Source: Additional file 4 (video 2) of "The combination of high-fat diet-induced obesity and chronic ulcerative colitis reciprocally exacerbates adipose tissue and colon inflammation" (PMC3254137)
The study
Male C57BL/6 mice, six weeks old at the start, were kept for 8 weeks in four groups: control, colitis, high-fat diet, and colitis plus high-fat diet. Colitis was induced with 3% dextran sodium sulfate in the drinking water for 5 days in weeks 1 and 4. The authors examined inflammation in the colon and visceral fat.

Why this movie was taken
It is the colitis-group example (standard chow plus dextran sodium sulfate) of four intravital recordings, one per group. It shows the microvasculature of epididymal adipose tissue in an anaesthetised mouse, x20 objective, single greyscale panel. Rhodamine 6G was injected intravenously to make leukocytes visible by fluorescence; recordings were made with more than one filter, and which illumination is used here is not stated. Rolling means moving slower than the regular flow in the vessel; adherent means stationary for at least 30 s. No clock, frame interval or scale bar is given.

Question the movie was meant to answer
How do leukocytes behave in the small vessels of the fat of a mouse with colitis on standard chow, and do any roll or adhere?

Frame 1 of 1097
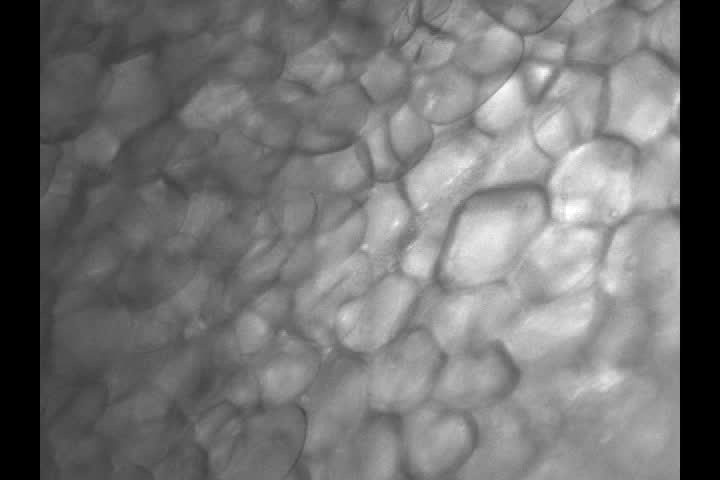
Epididymal fat is a packing of adipocytes, each filled almost entirely by one lipid droplet, with small vessels threading between them to deliver and carry away fatty acids, hormones and blood cells. The adipocytes appear here as rounded to polygonal bodies with dark rims, a contrast that looks like light refracted by lipid rather than rhodamine fluorescence. Between them, a faintly granular, straight-sided band runs diagonally beside the large angular adipocyte; it is probably a small vessel, its grain perhaps coming from blood cells, though only motion can confirm that.

In other tissues, inflamed endothelium of postcapillary venules displays selectins that slow passing leukocytes into rolling, then ICAM-1 and related ligands that let activated integrins hold them still. Dextran sodium sulfate injures the colonic epithelium, so the experiment asks whether inflammation there is accompanied by this endothelial activation in a fat depot away from the gut, without a high-fat diet.

At this moment the adipocytes look closely packed and intact, with no obvious gaps or clusters of infiltrating cells. I cannot identify a leukocyte with confidence: the small bright specks could be refraction at cell edges. Flow, rolling and adhesion all remain undetermined from one frame.

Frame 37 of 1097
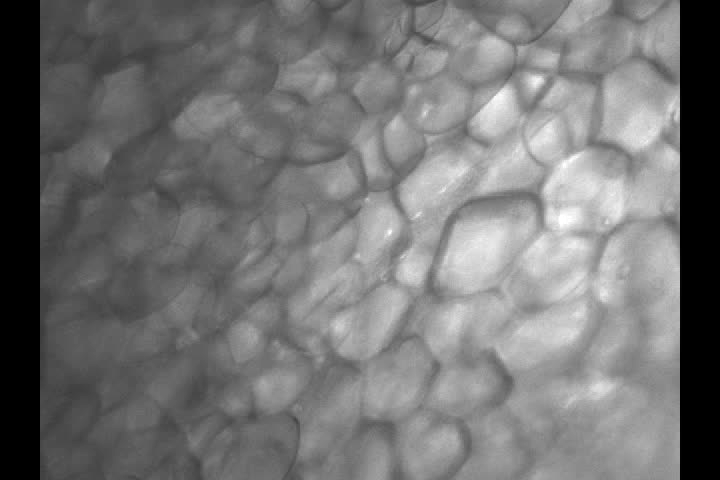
Blood is already flowing through the small vessel beside the large angular adipocyte while the fat pad around it is carried passively. The adipocytes keep their neighbours and outlines as they make one brief excursion, recoil the opposite way, then creep on in small steps. The anaesthetised mouse's breathing probably supplies the excursion; creep of the pad or slight handling could supply the rest.

The band's fine grain is replaced from one distinct image to the next, while the fat just outside it changes only about half as much and the bright streaks along its edge stay put. Noise or a focus change would not stop at the band's edges, so this is a perfused vessel, most likely filled with red cells. Each image is held for about eight frames, so no grain can be followed and neither direction nor speed is known.

The fixed streaks are probably refractile tissue, although a leukocyte stuck to the wall would move the same way. No rolling cell is evident, and so short an interval without a clock cannot meet the 30-second test for adhesion.

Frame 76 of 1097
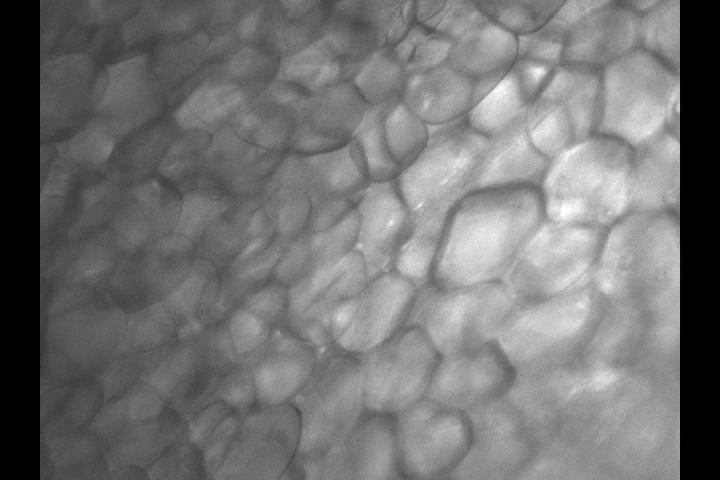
The fat lobule stays nearly still for most of this interval, wavering slightly, then late on is carried sharply and a slightly different layer of adipocytes comes into focus. Thin, complete rims appear around cells that were blurred, especially in the dimmer part of the lobule, while neighbours keep their contacts. These lipid-filled cells are stacked several deep, so a breath lifting the pad or the operator refocusing could do this. The adipocytes themselves need not have changed shape.

Blood keeps flowing past the angular adipocyte: the vessel's grain is renewed between images even while the pad rests, between that cell and its smaller neighbours. The grain is coarser before the shift and softens with the change of focal plane, but it goes on being replaced, so flow has not stopped. The bright streaks along the vessel keep their place relative to the adipocytes, so they still look like fixed tissue; no leukocyte can be seen rolling or newly stopping.

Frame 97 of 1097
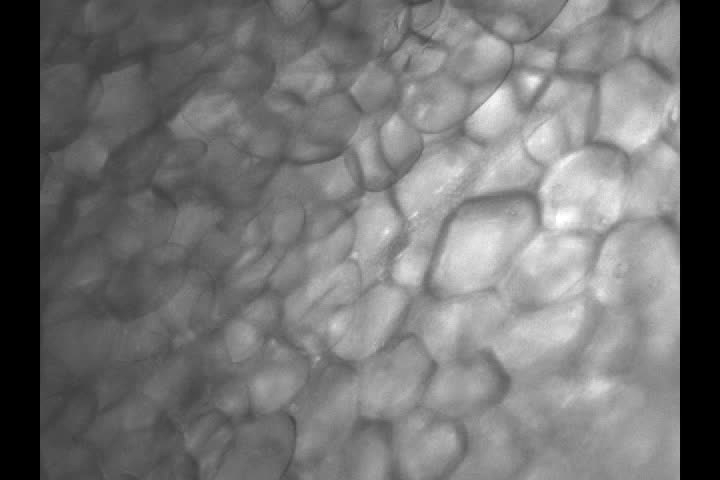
The lobule recoils early in this interval almost to where it lay before the last push, then mostly stays there with small wavering. The large angular adipocyte and its neighbours keep their shapes and contacts. A push that is undone this quickly favours a breath over settling of the pad.

The vessel comes back into focus as this happens. Its grain, soft at the start, sharpens into a dark-speckled strip running between the angular adipocyte and the smaller cells opposite, down to a darker granular stretch at its lower end. Packed red cells, which scatter and absorb light, are the likeliest source of the speckle, and the whole pattern is still exchanged between images, so blood continues to flow. It moves on too far between images for any grain to be followed, so its direction is not established.

The bright streaks beside the strip still move with the adipocytes, and I cannot identify any rolling or adherent leukocyte.

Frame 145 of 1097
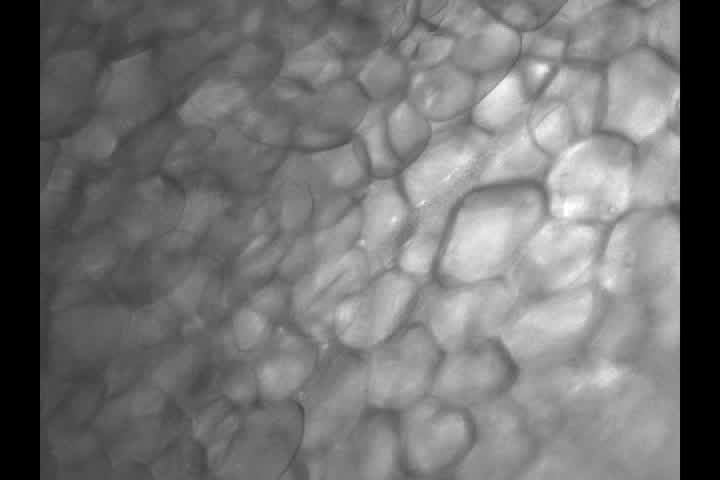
The fat lobule rests for most of this interval, wavering only slightly, then is displaced near the end by about a tenth of the large angular adipocyte's width. That cell and its neighbours keep their shapes and contacts. The push has the same direction and similar size as the earlier one and comes about 70 frames after it. A brief excursion, return, rest and similar excursion favours a recurring push, probably a breath, over the operator refocusing, though without a clock I cannot check the rate.

The vessel keeps its course beside the angular adipocyte, and its speckle is replaced between images through both the rest and the push, so blood keeps flowing while the tissue is nearly still. No grain can be followed along it. At the final shift its dark lower stretch looks less distinct, probably through image compression, which gives no evidence for loss of blood cells.

The bright streaks move with the surrounding fat and still look like fixed refractile tissue. No leukocyte can be identified rolling or newly arrested.

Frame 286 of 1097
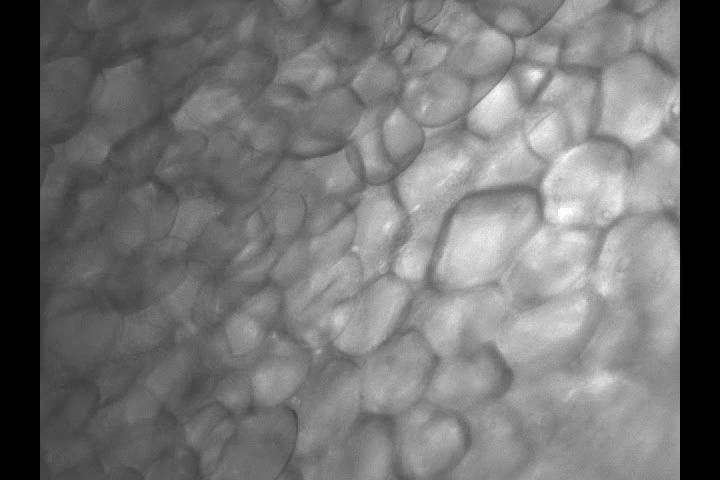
The fat pad is pushed twice more in this interval, around frames 200 and 270, each time in the same direction as before and each time springing back by the next distinct image. Between pushes it drifts slowly, and it ends close to a resting position. The spacing of roughly 55 to 70 frames matches the earlier pushes and strengthens breathing as the cause, although images taken this sparsely can distort a rhythm. The adipocytes near the vessel keep their architecture.

Blood flows throughout: the vessel's fine pattern beside the large angular adipocyte is exchanged between images while its course stays fixed. Blood in small venules usually moves too fast to follow at this spacing, so untraceable grain is what flow should look like. The softer grain at the end affects the nearby fat too and does not mean slower blood.

The bright streaks persist as narrow marks aligned with the vessel, rather than the rounded bodies expected of adherent leukocytes. They are probably wall or connective-tissue fibres. No rolling or newly arrested leukocyte can be identified, although a fast roller could be missed.

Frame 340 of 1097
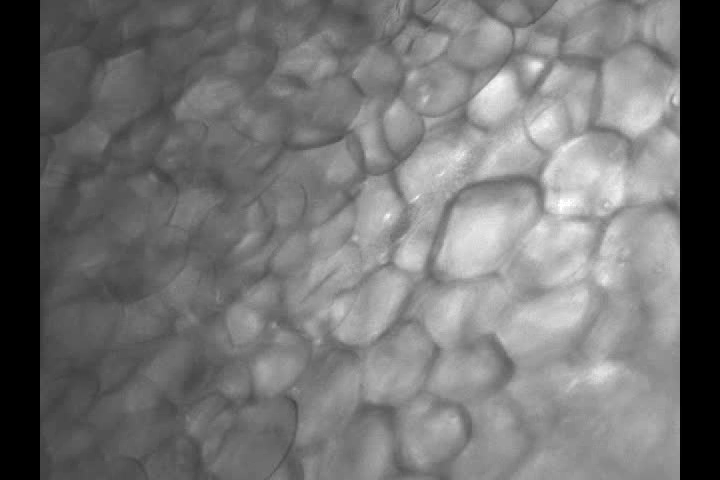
The fat pad now settles: after slight wavering it takes one clear step around frame 323 and stays near the new position instead of recoiling. That separates slow creep from the brief, reversible pushes seen earlier. The large angular adipocyte and its neighbours keep their contacts throughout.

The vessel stays perfused through the step. By the end, the speckled strip between the angular cell and its smaller neighbours is crisp, down to its dark lower stretch, and its pattern is still wholly replaced between images. Packed red cells remain the best explanation. No cell can be followed, so the direction of flow remains unknown.

The narrow bright streaks hold the same place beside the strip, which strengthens the reading that they are fixed wall or connective tissue. No rolling or newly adherent leukocyte can be identified.

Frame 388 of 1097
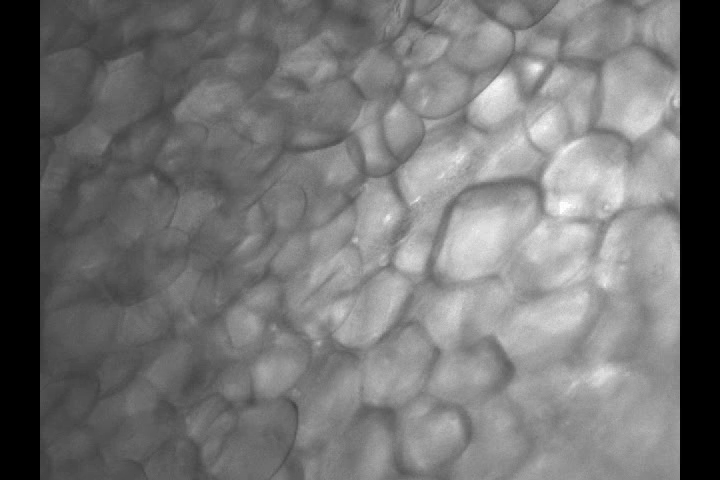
The fat lobule rests through most of this interval. A small passive displacement around frame 379 is largely undone by the end, with the large angular adipocyte and its neighbours keeping their contacts. It is weaker than the earlier pushes, so it could be a breath caught partway or ordinary wavering.

Because the tissue barely moves, this is a clean view of the blood. The speckle between the angular adipocyte and the smaller cells opposite is replaced in every new image, about twice as strongly as texture in the fat alongside, which slight refocusing or noise cannot explain. The vessel therefore carries a steady stream of cells past these adipocytes, though no grain can be followed to give a direction.

The narrow bright streaks stay at the same sites. No rounded cell can be identified rolling along the vessel or newly stopping there.

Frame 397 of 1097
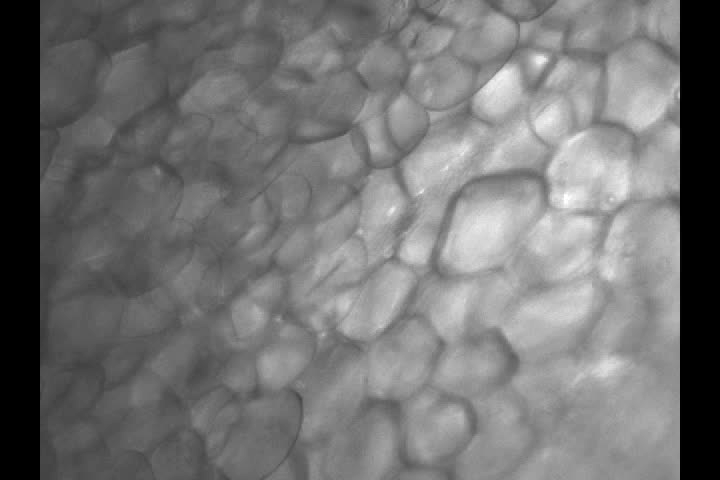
The fat lobule is pushed again: it rests at first, moves quickly partway through the interval, then holds its new position. The large angular adipocyte, its rounded neighbour and the smaller cells opposite travel together by a similar amount and keep their contacts. The direction matches the earlier strong pushes and the timing, about 125 frames after the last strong one, is close to twice their usual spacing. That fits breathing whose intervening push was too brief or weak to be caught.

The vessel rides along with its dark lower stretch still present, and its grain is exchanged across the push, as it is at rest. Its fine grain softens at the end, but so does the texture over the lipid-filled cells, so image compression contributes and slowed blood cannot be inferred.

The bright streaks beside the vessel move with the adipocytes. No rolling or newly arrested leukocyte can be identified.

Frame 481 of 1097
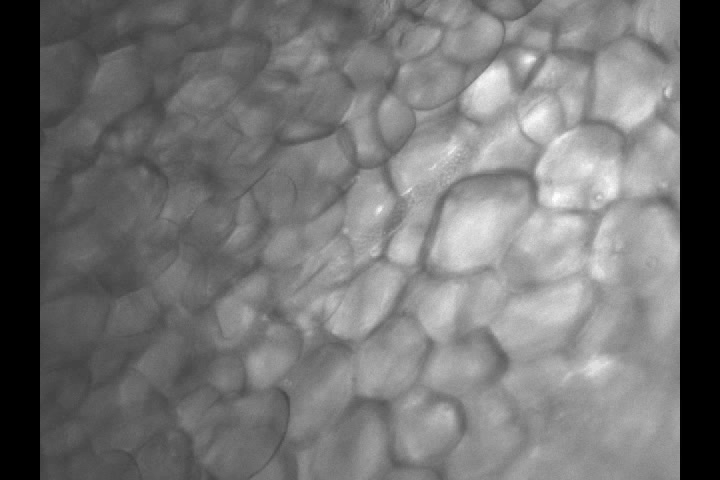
The fat lobule recoils quickly from its last displacement, rests for some 40 frames, is pushed again near frame 449, recoils, and then creeps on in small steps to the end. The large angular adipocyte, its rounded neighbour and the smaller cells opposite keep their contacts, so a recurring push, probably breathing, is being added to slow settling.

Blood keeps moving through the vessel, which ends as a distinctly beaded strip running down to its dark lower stretch. Single grains much smaller than the adipocytes fit packed red cells; they are replaced between images, so none can be followed and the direction of flow stays unknown.

A tiny ring-like body on the rounded adipocyte stays at the same site as that cell moves. It lies outside the vessel and may be a small lipid droplet or a cell resting on the fat, so it is not an intravascular adherent leukocyte. The narrow bright streaks also stay put, and no rolling or newly arrested cell can be identified.

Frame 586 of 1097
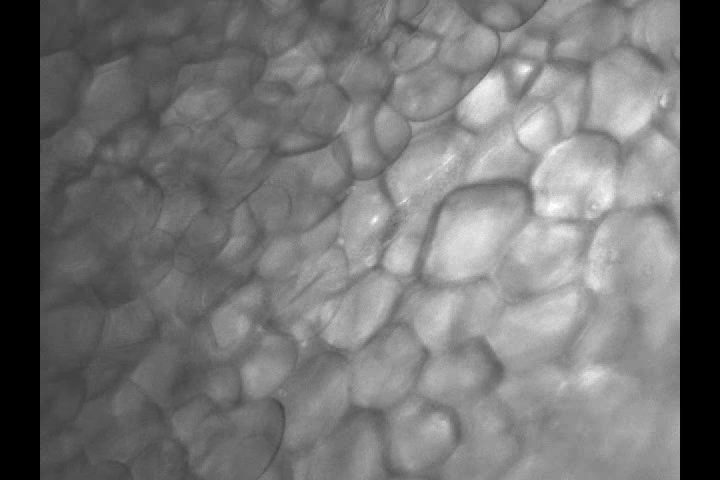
The fat lobule receives its strongest push so far around frame 521, about a tenth of the large angular adipocyte's width, and springs back by the next distinct image. It then rests, is pushed less strongly near frame 575, and ends on a larger opposite shift. The angular adipocyte, its rounded neighbour and the smaller cells opposite move together without losing contact, and rims sharpen briefly in the dimmer part of the lobule at the strongest push, as if the pad were lifted through focus. Breathing remains the likeliest cause.

The vessel keeps its course beside the angular adipocyte and its beads are replaced between images across both pushes, so lifting the pad this far does not visibly interrupt its blood supply. The softer grain after the final shift affects the fat as well. The tiny ring-like body still rides on the rounded adipocyte, so it is fixed to that cell.

The narrow bright streaks also hold their sites, and no rounded cell can be identified rolling or newly stopping along the vessel. Because the contrast still looks refractive, unseen leukocytes cannot be taken as absent.

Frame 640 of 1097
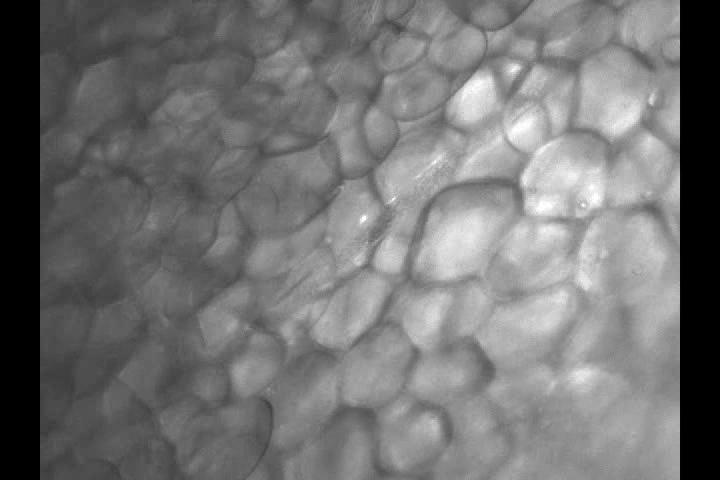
The fat pad is carried a long way: it first swings partly back, makes its largest step near frame 601, then creeps steadily sideways to the end. Cells around the vessel move together, but fat in the dimmer part slips slightly against them. The lobule is therefore not quite rigid; stacked layers probably shear as the pad settles, with breathing added.

The vessel's grain becomes crisp, and the same image-to-image renewal continues past the small round adipocyte, in line with the strip. The blood therefore flows in one longer vessel that passes above or below that fat cell. Its direction cannot be read.

By the end, several fine bright lines run parallel to the strip and also cross the small round adipocyte. Such lines fit collagen or wall fibres better than leukocytes. A compact bright body beside the vessel's dark lower stretch, visible since the start, has become brighter while staying at its site. Its gradual brightening fits a slow change in focus rather than a cell arriving. The ring-like body stays with the rounded adipocyte, and no rolling or newly arrested cell can be identified.

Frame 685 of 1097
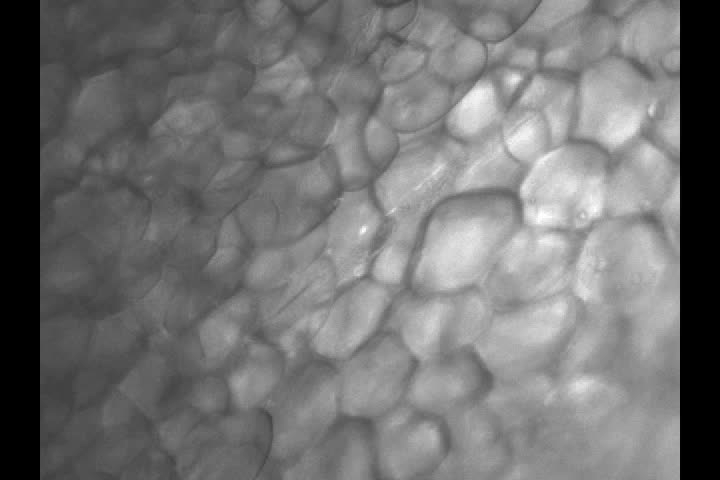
The fat lobule wavers through the first part of this interval, takes a brief push near frame 661, recoils, and is then carried on, with the steps shrinking toward the end. The large angular adipocyte, its rounded neighbour and the ring-like body on that neighbour shift together by nearly the same amount. The net movement runs across the earlier sideways drift instead of back along it, so slow settling continues in a new direction with breathing probably superimposed.

The vessel is strongly speckled before the shift and its grain softens as the fat moves, although compression smooths the nearby adipocytes as well. The pattern is still replaced in each new image, both beside the angular cell and beyond the small round adipocyte, so blood continues along the whole visible course and the softer grain is no sign of slower flow.

The fine bright lines keep their places along the strip and across the small adipocyte, like fixed fibres. No leukocyte can be identified rolling or newly stopping.

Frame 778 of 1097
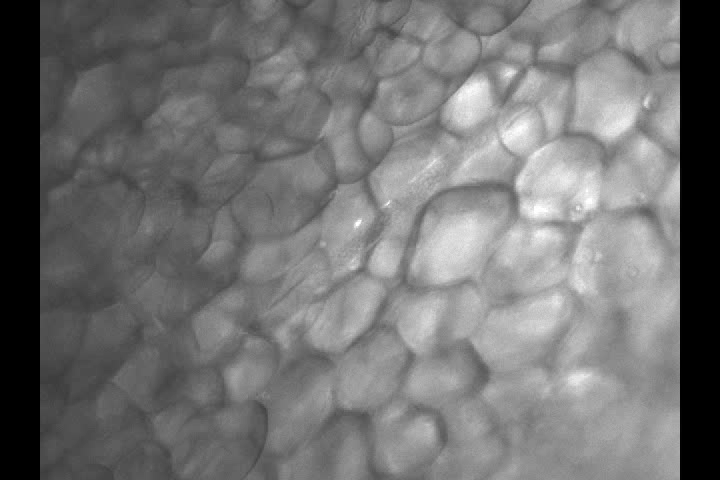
The fat lobule mostly wavers about its resting position, then is carried as one piece, with the clearest displacement toward the end. The large angular adipocyte and its neighbours move together and keep their contacts, so this is again passive, probably breathing with some slow settling.

The last shift leaves the vessel in good focus. Its fine speckle can be traced from the dark lower stretch, past the angular adipocyte, and up to the small round adipocyte, and it is renewed between images along that whole length. A single vessel therefore carries blood past these cells, running at a different depth from the small round one. The direction of flow remains unknown.

Small ring-like bodies like the one on the rounded adipocyte can also be made out on or beside other fat cells. Their scatter outside the vessel favours lipid droplets, but they are small enough relative to the adipocytes to be leukocytes in the tissue. The bright streaks stay fixed, and no cell is seen rolling or newly stopping in the vessel.

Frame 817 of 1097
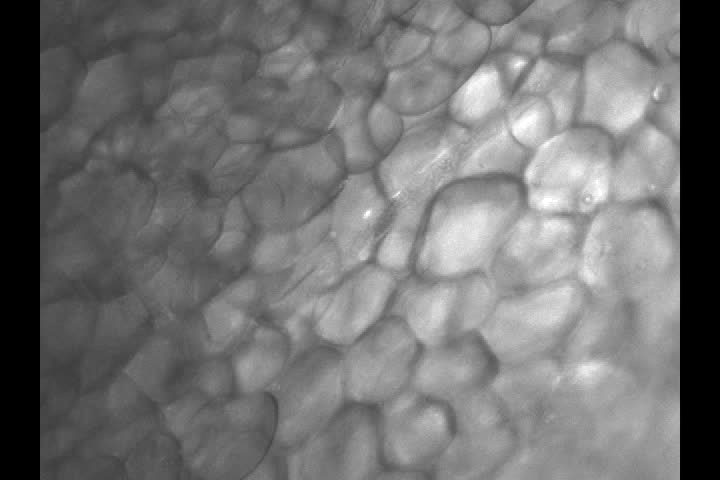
The fat lobule stays near its resting position for most of this interval, interrupted by one brief push near frame 801 that springs back, then takes another clear step at the very end. The large angular adipocyte, its neighbours and the ring-like bodies on them shift by nearly the same amount, so the pad is again being carried passively, probably by breaths.

The vessel keeps its grain through the final step. Coarse beading is visible beside the angular adipocyte and up toward the small round one, so a displacement need not take the vessel out of focus; slow settling probably also sets its depth. The beads are replaced from image to image before and across the step, so red cells, the likeliest content, keep flowing. None can be followed.

The ring-like bodies stay at their sites on the fat cells, although the faint one on the large adipocyte is hard to see by the end, probably through focus or compression. No cell is seen rolling or newly stopping in the vessel.

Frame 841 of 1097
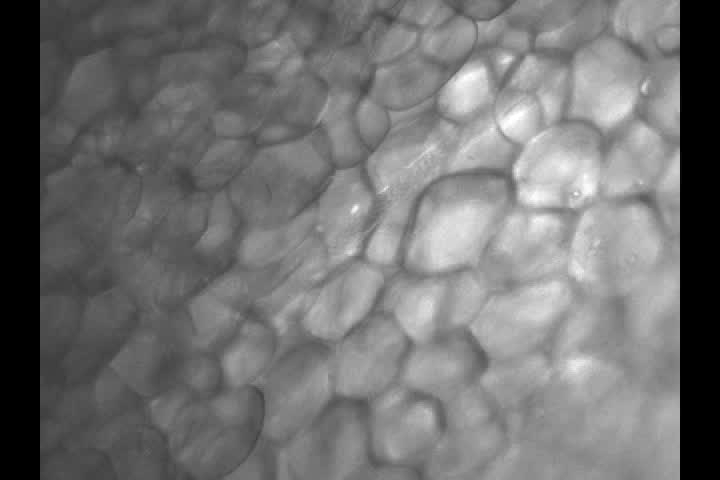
The fat lobule first recoils part of the way from its last push, then is carried sideways in small steps, with its largest vertical shift at the end. The large angular adipocyte, its rounded neighbour and the small round adipocyte keep their contacts, so the force acts on the whole neighbourhood. Breathing probably supplies the recoil and the final shift, while the one-way sideways creep fits slow settling or handling.

Fine parallel lines stand out along the vessel and across the small round adipocyte as its depth changes. They probably mark collagen or wall fibres in a slightly different layer. The vessel's beading persists beside them, strong and still replaced between images, so fibres and flowing blood are in view together. Compression smooths the nearby fat and sometimes the beads, which says nothing about flow.

The faint ring on the large adipocyte is visible again, so its earlier fading was probably optical. It and the ring on the rounded neighbour stay with their cells. No cell is seen rolling or newly stopping in the vessel.

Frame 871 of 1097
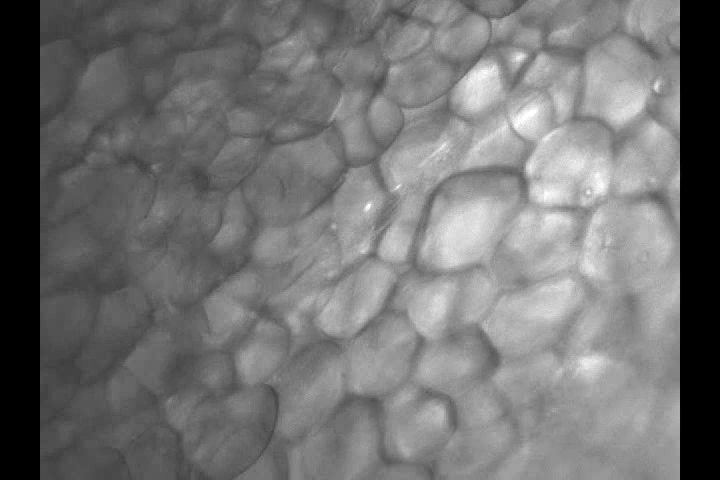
The fat lobule wavers with one brief push near frame 855, then is carried sideways as one piece in a quick final step. The large angular adipocyte, its ringed neighbour and the small round adipocyte all move by nearly the same amount and keep their contacts, so the pad is again being moved passively, probably by a breath.

Blood flows on through the vessel: the beading is replaced in every new image, twice as strongly as texture in the fat beside it, even though its visible coarseness rises and falls as compression smooths vessel and fat alike. The bright lines along the vessel remain in place, like fibres in or near its wall.

The compact bright body near the vessel's dark lower stretch keeps its place and brightness and travels with the tissue. Its centre lies just outside the column of moving grain, so it is more likely a refractile particle or a cell in the tissue than a leukocyte adhering inside the vessel. Without a fluorescence view its identity stays open. No cell is seen rolling or newly stopping.

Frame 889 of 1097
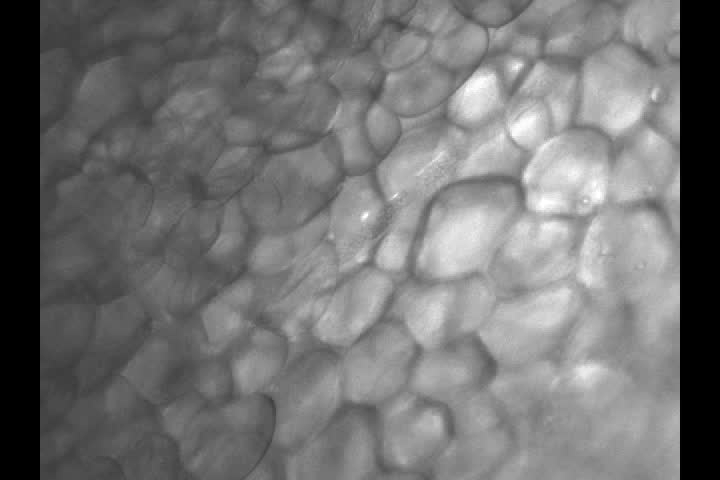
The fat lobule is carried in two short steps, with the large angular adipocyte, its ringed neighbour and the small round adipocyte moving together and keeping their contacts. The movement partly reverses the earlier one-way drift, so breathing with slow settling still fits.

With the displacement, the vessel's contents become clearer without the fibres disappearing. Distinct beading fills the track beside the angular adipocyte while the bright line along its edge stays as strong as before; in the lower stretch, grain shows more and the crossing lines show less. Wall or collagen fibres and a lumen of small bodies, probably red cells, therefore lie close together in depth, with focus and compression shifting the balance between them. The beads are exchanged between images, so blood is flowing, in a direction that cannot be read.

The compact bright body beside the lower stretch moves by the same amount as the fat cells and stays just outside the moving grain. No cell is seen rolling or newly stopping.

